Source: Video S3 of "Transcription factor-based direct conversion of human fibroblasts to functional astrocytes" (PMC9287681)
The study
The authors express transcription factors (Sox9 and Nfib, with or without Nfia) in cultured human fibroblasts, aiming to turn them directly into astrocytes, and compare these cells with control fibroblasts carrying only the rtTA transactivator and with primary human fetal astrocytes.

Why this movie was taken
It belongs to a live calcium-imaging test in which cultures are exposed to ATP. This file should show the primary human fetal astrocytes, used as the reference cell type. Cells are loaded with Fluo-4, a dye that gets brighter when intracellular calcium rises. There is a single panel, apparently in false colour (black and blue dim, purple to orange and yellow bright); no colour key is given. The frames show no clock, scale bar or mark of ATP addition; frame interval and time of addition are not stated in the text available.

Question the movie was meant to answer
Does intracellular calcium in these cells change when ATP is applied, and if so in which cells and with what time course?

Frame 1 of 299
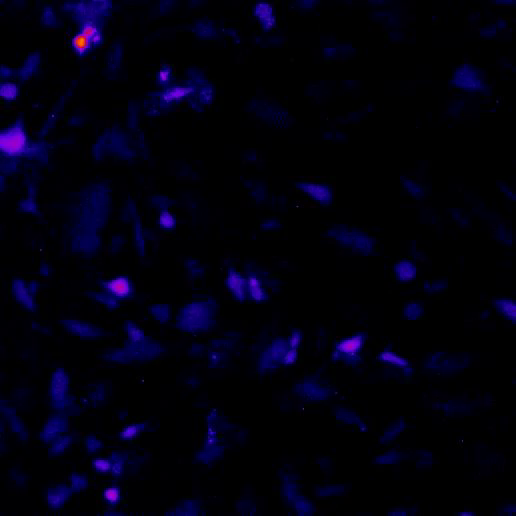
These cells, probably primary human fetal astrocytes, are sitting mostly at rest, with cytosolic calcium held low by pumps that push it out of the cell or back into the endoplasmic reticulum. Most spindle-shaped and broad, flat cell bodies give only faint Fluo-4 signal, and many in the sparser region, including most in the close-up, barely rise above background.

Astrocytes are electrically quiet and signal largely through calcium. In cultured human fetal astrocytes, ATP acts entirely through P2Y1 and P2Y2 receptors: phospholipase C makes IP3, IP3 opens calcium channels on the endoplasmic reticulum, and emptied stores then draw calcium in from outside; P2X channels, important in rodents, add nothing measurable (PMC5601250). Pumps then restore the baseline, while released ATP and gap junctions can pass the signal to neighbours. The experiment asks whether these cells have that machinery working, though fibroblasts can also carry P2Y receptors (PMC3848849), so a response alone would not prove astrocyte identity.

A minority of cells are already bright, mainly compact or rounded ones and one small cluster. They may be spontaneously active, or stressed with poorly controlled calcium, but thicker bodies or heavier dye loading would look the same with a single-wavelength dye. Only each cell's change from its own baseline will separate these.

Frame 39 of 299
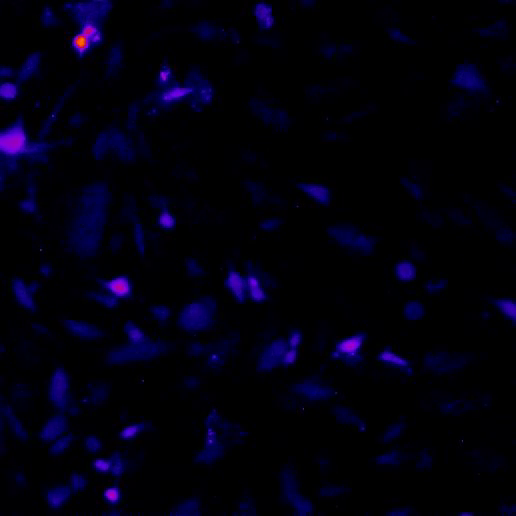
The cells are holding calcium at rest: leak into the cytosol and removal by pumps stay balanced, and no coordinated Fluo-4 rise or travelling wave appears. The spindle-shaped and broad, flat cells keep the same faint signal throughout, so either ATP has not yet reached them or they have not responded; with no addition mark, the frames cannot say which. The stretch does give a steady baseline, with no obvious dye bleaching, against which a later rise can be judged.

The compact bright cells and the bright cluster also stay level. This weakens the idea that they were caught mid-transient, and fits heavier dye loading, thicker bodies or lastingly raised calcium in stressed cells.

No cell gives a clear spontaneous transient, bright or dim. These cells therefore appear quiet without a stimulus, although the faintest ones are displayed so close to black that a very small rise could be missed.

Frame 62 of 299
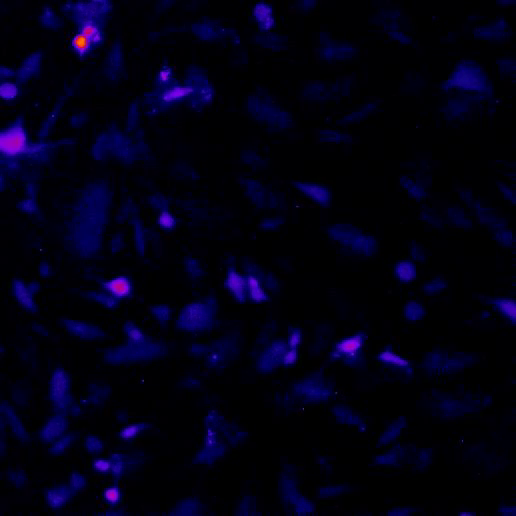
The cells still hold resting calcium, and no cell yet shows a response of its own. Over this stretch the measured compact and flat cells creep up by only a few percent of the display range, with a slightly larger shared step in the last two frames that makes the broad, flat and slender cells of the sparser region easier to outline.

That step is unlikely to be calcium release. It has about the same small size in flat, spindle-shaped and compact cells, whatever their resting signal, and the darkest spaces between cells begin to lift too. Release through IP3 receptors would be expected to differ strongly from cell to cell. An even addition of light across the culture, such as a change in the bathing fluid or focus, fits better, and it raises cells just above black so that they seem to switch on together.

The large triangular cell in the sparser region rises along with the others, not clearly beyond them. No cell gives a spontaneous transient in this stretch, and no wave passes between neighbours.

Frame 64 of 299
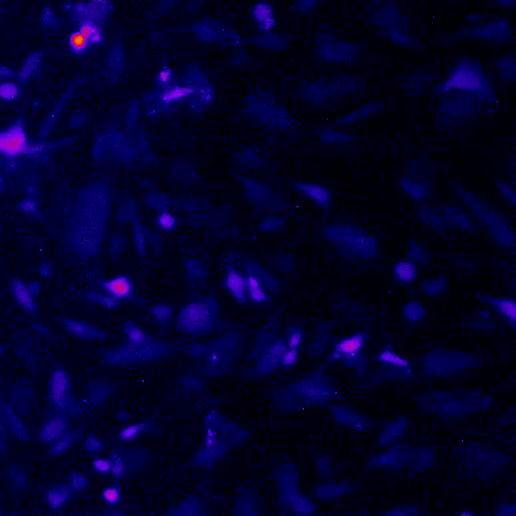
The cells continue the slight shared brightening, but a coordinated calcium release is still not established. The flat, slender and compact cells, including the broad flat cell in the denser region and a large rounded cell near the middle of the culture, all gain a similar small amount, and the cell-free gaps lift with them, most clearly at the last step. Calcium inside cells cannot brighten empty spaces, so this common part is background light.

The triangular cell is the exception: it now climbs faster than its neighbours and may be starting a calcium rise.

The brightest cluster is briefly displaced while its neighbours stay in place, as loosely attached cells might be when fluid moves. Together with the background lift, this probably marks ATP solution being added: the same sudden lift appears in both companion recordings of this study, starting at about frame 61 in one and 68 in the other. If so, IP3-driven release should soon raise individual cells well above the background. No wave passes between neighbours.

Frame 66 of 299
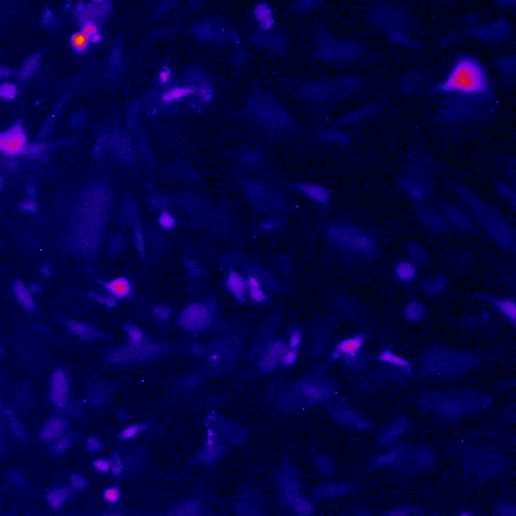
The triangular cell in the sparser region now raises its cytosolic calcium sharply, the first clear transient in this culture. Its Fluo-4 signal roughly triples over two frames, from faint to among the brightest cells, far beyond the continuing background lift. The small gain just before was therefore probably the foot of this rise. The accelerating climb fits IP3-driven release, in which calcium leaving the endoplasmic reticulum helps open more IP3 receptors. The signal is highest over the cell's centre, which may reflect its thickness as much as where release occurs.

ATP arrival is the likely trigger, because the rise comes while the background is lifting and no cell fired spontaneously before it. The flat cell touching it gains only the background, so calcium is not visibly spreading through contacts. The large flat cell in the denser region and the compact bright cells also gain no more than the shared lift, so none of them is responding yet. This lead of one cell over all others could reflect differences in P2Y receptor number, store filling or local ATP.

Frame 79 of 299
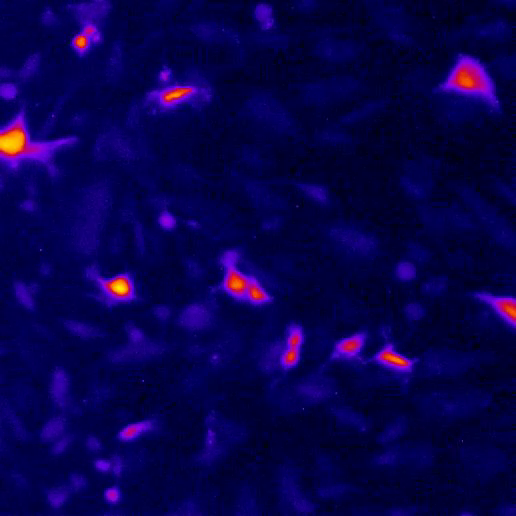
A subset of cells is now releasing calcium, one after another, and most cells that fire hold it near its peak so far. After the triangular cell, a slender cell in the lower part of the sparser region fires, followed by the compact cell on the far side, one of the central pair, the branched cell and several others, about ten by the end of the interval. Most jump within two or three frames, as expected if IP3-driven release is regenerative. The right central cell and the cell at the far edge have already begun to fall. In fetal human astrocytes the sustained phase needs calcium from outside (PMC5601250), which could hold up the rest, though Fluo-4 saturation could also flatten a peak.

The scattered order argues against one wave crossing the culture and fits a shared stimulus, probably ATP, with cell-specific thresholds. In both close pairs, however, the second cell follows the first, by one frame in one pair and about five in the other, so local relay through gap junctions or released ATP is possible. Thin processes are revealed by the calcium signal rather than newly grown.

Most flat cells, including the large one in the denser region, gain only the background lift, which levels off from about frame 69. Several compact bright cells do respond, so a bright baseline did not mean stress or failed signalling; the brightest cluster still does not.

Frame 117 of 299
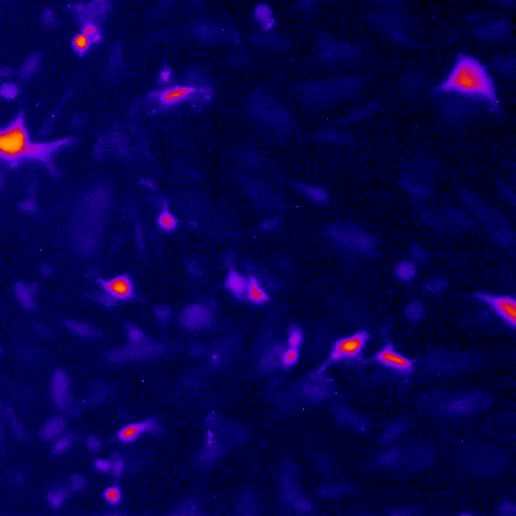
The responding cells pass from their first calcium release into recovery, and several already release again. Early on, three more cells fire: the compact cell with a slender process, the process-bearing cell beside the lower-right pair, and a small cell in the denser region. Each jumps within a few frames and then falls over tens of frames, which fits store release followed by pumping back into the endoplasmic reticulum and out of the cell.

In the central pair, both cells decline, then the right one fires a second full transient near frame 106 while its partner keeps falling. The slender cell near the branched cell also peaks again, and the cell at the far edge fires twice more about twenty frames apart. Stores are therefore refilling, and IP3 production is probably continuing. The divergence within the central pair argues against tight coupling through gap junctions.

One faint flat cell in the sparser region gives a small, brief rise, so the dim flat cells are not all silent. A compact cell that had stayed level begins a slow climb near frame 101. The triangular and branched cells stay high with modest decline. These opposite changes, while most dim cells hold steady, make bleaching an unlikely explanation.

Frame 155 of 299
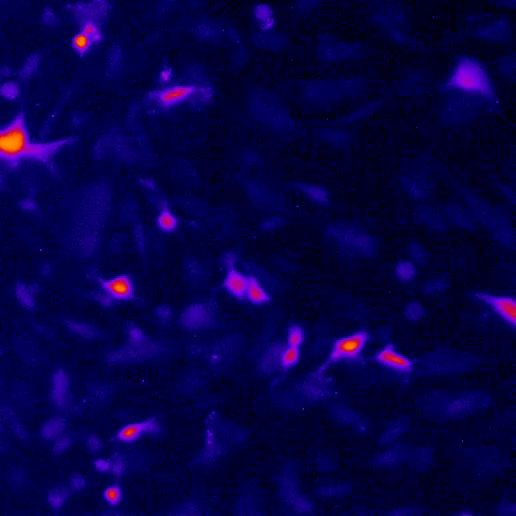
Most responding cells are now releasing calcium repeatedly, each on its own schedule. The compact cell with the slender process climbs to a second peak and falls again, and the slender cell near the branched cell completes its third. Both cells of the lower-right pair, the small process-bearing cell in the denser region and the edge cell also rise and fall again. Such cycles probably reflect IP3 receptors opening, being inhibited by high calcium, and reopening once pumps have cleared the cytosol and refilled the stores.

In the central pair, both cells drop low before the left one fires; its neighbour follows about five frames later, and both then decline. This order could mean weak local relay through gap junctions or released ATP. But the right cell fires 39 frames after its last peak, close to its previous spacing, so it may simply be keeping its own rhythm.

The triangular cell, first to fire, loses most of its signal without rebound, so its apparent plateau was only long-lasting; receptor desensitisation or falling IP3 could end it. The faint flat cell in the sparser region fires again, larger and longer, and the slowly climbing compact cell peaks late and broadly. The branched cell stays high, and most dim cells still show no clear response.

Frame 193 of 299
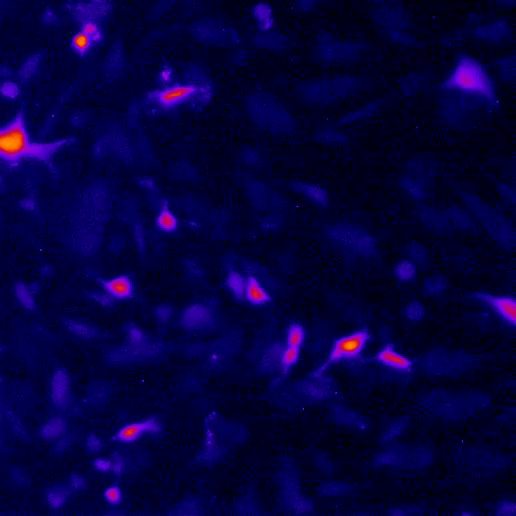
Many responders keep cycling calcium out of step, so the activity is now set by each cell rather than by a shared event. The compact cell with the slender process climbs gradually to a third peak about halfway through, then falls again. Repeated peaks mean its stores are refilled between releases, as expected if IP3 production continues, probably because ATP or its breakdown products still act on the receptors. The slender cell near the branched cell and the edge cell continue with smaller, more frequent peaks, as if releasing only part of their stores each time.

In the central pair, both cells sink to a low level, then the right one fires sharply near frame 186 and is already declining, while its left neighbour stays low. It comes 41 frames after its last peak, without any left-hand lead, so two independent oscillators fit better than a left-to-right relay.

The triangular cell reverses its decay with a small rise and fall peaking near frame 177, so it too can release calcium again. The upper cell of the lower-right pair starts another climb. The faint flat cell and the late-peaking compact cell return toward baseline. The branched cell stays high, perhaps through sustained calcium entry, and most dim cells remain unresponsive.

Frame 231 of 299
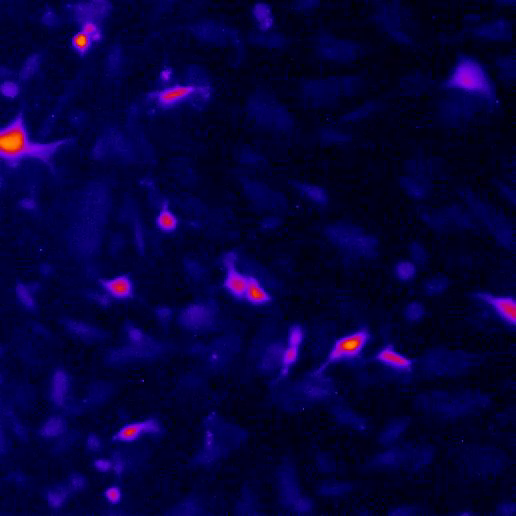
The central pair gives the largest calcium releases now, and both cells still have stores full enough for another strong one. The right cell first clears its last transient. The left cell then climbs from its low level to a sharp peak near frame 218, its short process brightening with the body, and the right cell peaks about nine frames later while the left is already falling.

This left-then-right order matches one earlier paired event, but it is weak evidence for relay. The right cell's peak comes about 41 frames after its previous one, the same spacing as when it fired with its neighbour silent. A relay should have advanced it. The right cell is better explained as its own clock, with the left one running about half as fast.

The upper cell of the lower-right pair reaches its third peak near frame 199 and then recovers; its peaks are about 60 frames apart. The triangular cell gives another small rise and fall, peaking near frame 211. The compact cell with the slender process shows no clear fourth peak, perhaps because its IP3 drive is weakening. The branched cell stays high, and most dim cells remain unresponsive.

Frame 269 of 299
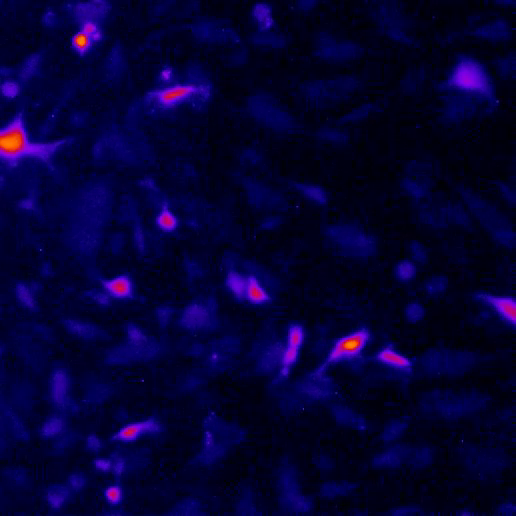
The right cell of the central pair completes another calcium cycle on its own. Both cells first pump calcium down from their paired release, then the right one climbs again over about fifteen frames to a peak near frame 262 and begins to fall, while its left neighbour stays low. Its recent peaks are 35 to 41 frames apart whether or not the left cell takes part, so an internal cycle of IP3 receptor opening, inhibition and store refilling explains it better than relay. This peak is lower and rises more slowly than the earlier ones, as expected if IP3 drive or store filling is weakening.

The upper cell of the lower-right pair makes its fourth peak near frame 259, again about 60 frames after the last, while its lower partner dims slightly. Even adjoining cells therefore keep different rhythms.

The late-peaking compact cell in the denser region begins to rise again after a long quiet stretch. The branched cell keeps its sustained elevation, the compact cell with the slender process shows only small ripples, and the triangular cell barely changes. Most dim cells still show no response.

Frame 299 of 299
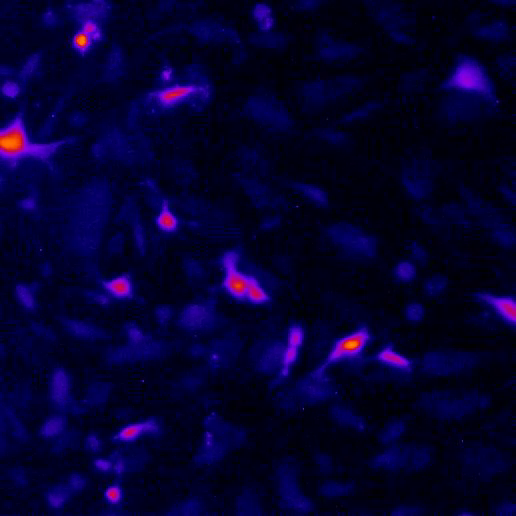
The left cell of the central pair still has releasable calcium stores at the end of the recording. Its signal creeps up from around the middle of this interval, then jumps over about six frames and levels off near its peak in the last three, its short process brightening too. That slow foot and fast upstroke fit IP3 receptors recruiting one another once local calcium passes a threshold.

The right cell stays moderately raised and makes only a low, broad rise near frame 290, so its cycle is damping. The left cell fires without a strong right-hand release, which favours separate oscillators.

Other cells are still active. The compact cell with the slender process finally gives a small fourth peak near frame 291, the late-peaking compact cell reaches a second broad maximum, and the triangular cell makes another small rise and fall. Both cells of the lower-right pair dim, the upper one beginning to recover at the end. The branched cell stays high, and most dim cells remain unresponsive.

Overall, about one cell in eight gave staggered calcium responses that decayed, persisted or cycled. ATP is the probable cause, since firing began with a background lift that also marks the companion recordings, but without a vehicle control this movie cannot prove it.

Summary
These cells, probably primary human fetal astrocytes, hold cytosolic calcium low, with no clear spontaneous transient from frames 1 to about 61. From frame 61 to 69 cells and cell-free gaps brighten together, which is background light rather than calcium; the brightest cluster is briefly displaced, so fluid was probably added. The triangular cell fires by frame 66, and about a dozen scattered others follow by frame 82, each within a few frames and without a travelling wave.

The likely mechanism, known from cultured human fetal astrocytes, is ATP acting on P2Y1 and P2Y2 receptors, with IP3 opening endoplasmic reticulum channels and store-operated entry sustaining the signal (PMC5601250). Pumps then clear the cytosol. Afterwards most responders cycle: the right central cell peaks about every 34 to 41 frames until damping late, the upper cell of the lower-right pair about every 60, and others faster with shrinking peaks. The triangular cell decays, with small later rebounds, and the branched cell stays high to frame 299. Most flat, dim cells show no clear response. The frame interval is unknown, so none of this converts to seconds.

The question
Largely answered. Calcium rises in about one cell in eight (roughly 15 of 120): compare the quiet frames 1-61 with frames 66-82. Most responders are compact or process-bearing, plus the large triangular cell; one faint flat cell also fires twice (frames 85 and 131). Onsets are staggered over about 17 frames, and the later course is decay, plateau or repeated peaks. Both companion recordings show the same background step, at about frames 61 and 68, so it very probably marks ATP addition; the first cell here fires within about five frames of it. There is still no vehicle control. By the same measure about 8% and 60% of cells respond in the companions, in keeping with the study's reported 7.6% for control fibroblasts and 74% for induced cells, while this movie fits the 15% reported for fetal astrocytes. That supports the file assignment.

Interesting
First, so few astrocytes respond, whereas 87% of cultured human fetal astrocytes did in another study (PMC5601250). Most responders were already brighter than the flat cells at frame 1, yet the brightest cluster never clearly responded. Cell state, receptor number, culture age or dye loading could explain this; confidence is moderate for the pattern, low for the cause. A ratiometric indicator, then staining the same cells for GFAP and P2Y receptors, would test it.

Second, the touching central cells keep separate rhythms: the right one's spacing was about 41 frames both with its neighbour silent (frame 186) and just after its neighbour fired (frame 227). Internal IP3-receptor cycles with weak or no coupling would explain this; confidence is moderate. Gap-junction blockers, apyrase and dye transfer would test for coupling.

Third, the branched cell stays high while others decay or cycle. Its plateau sits well below its own first peak, so neither the display nor the indicator is likely to be saturated there. Sustained store-operated entry or slow clearance is more likely; confidence is low to moderate. Removing external calcium during the plateau, or blocking store-operated channels, would separate these.

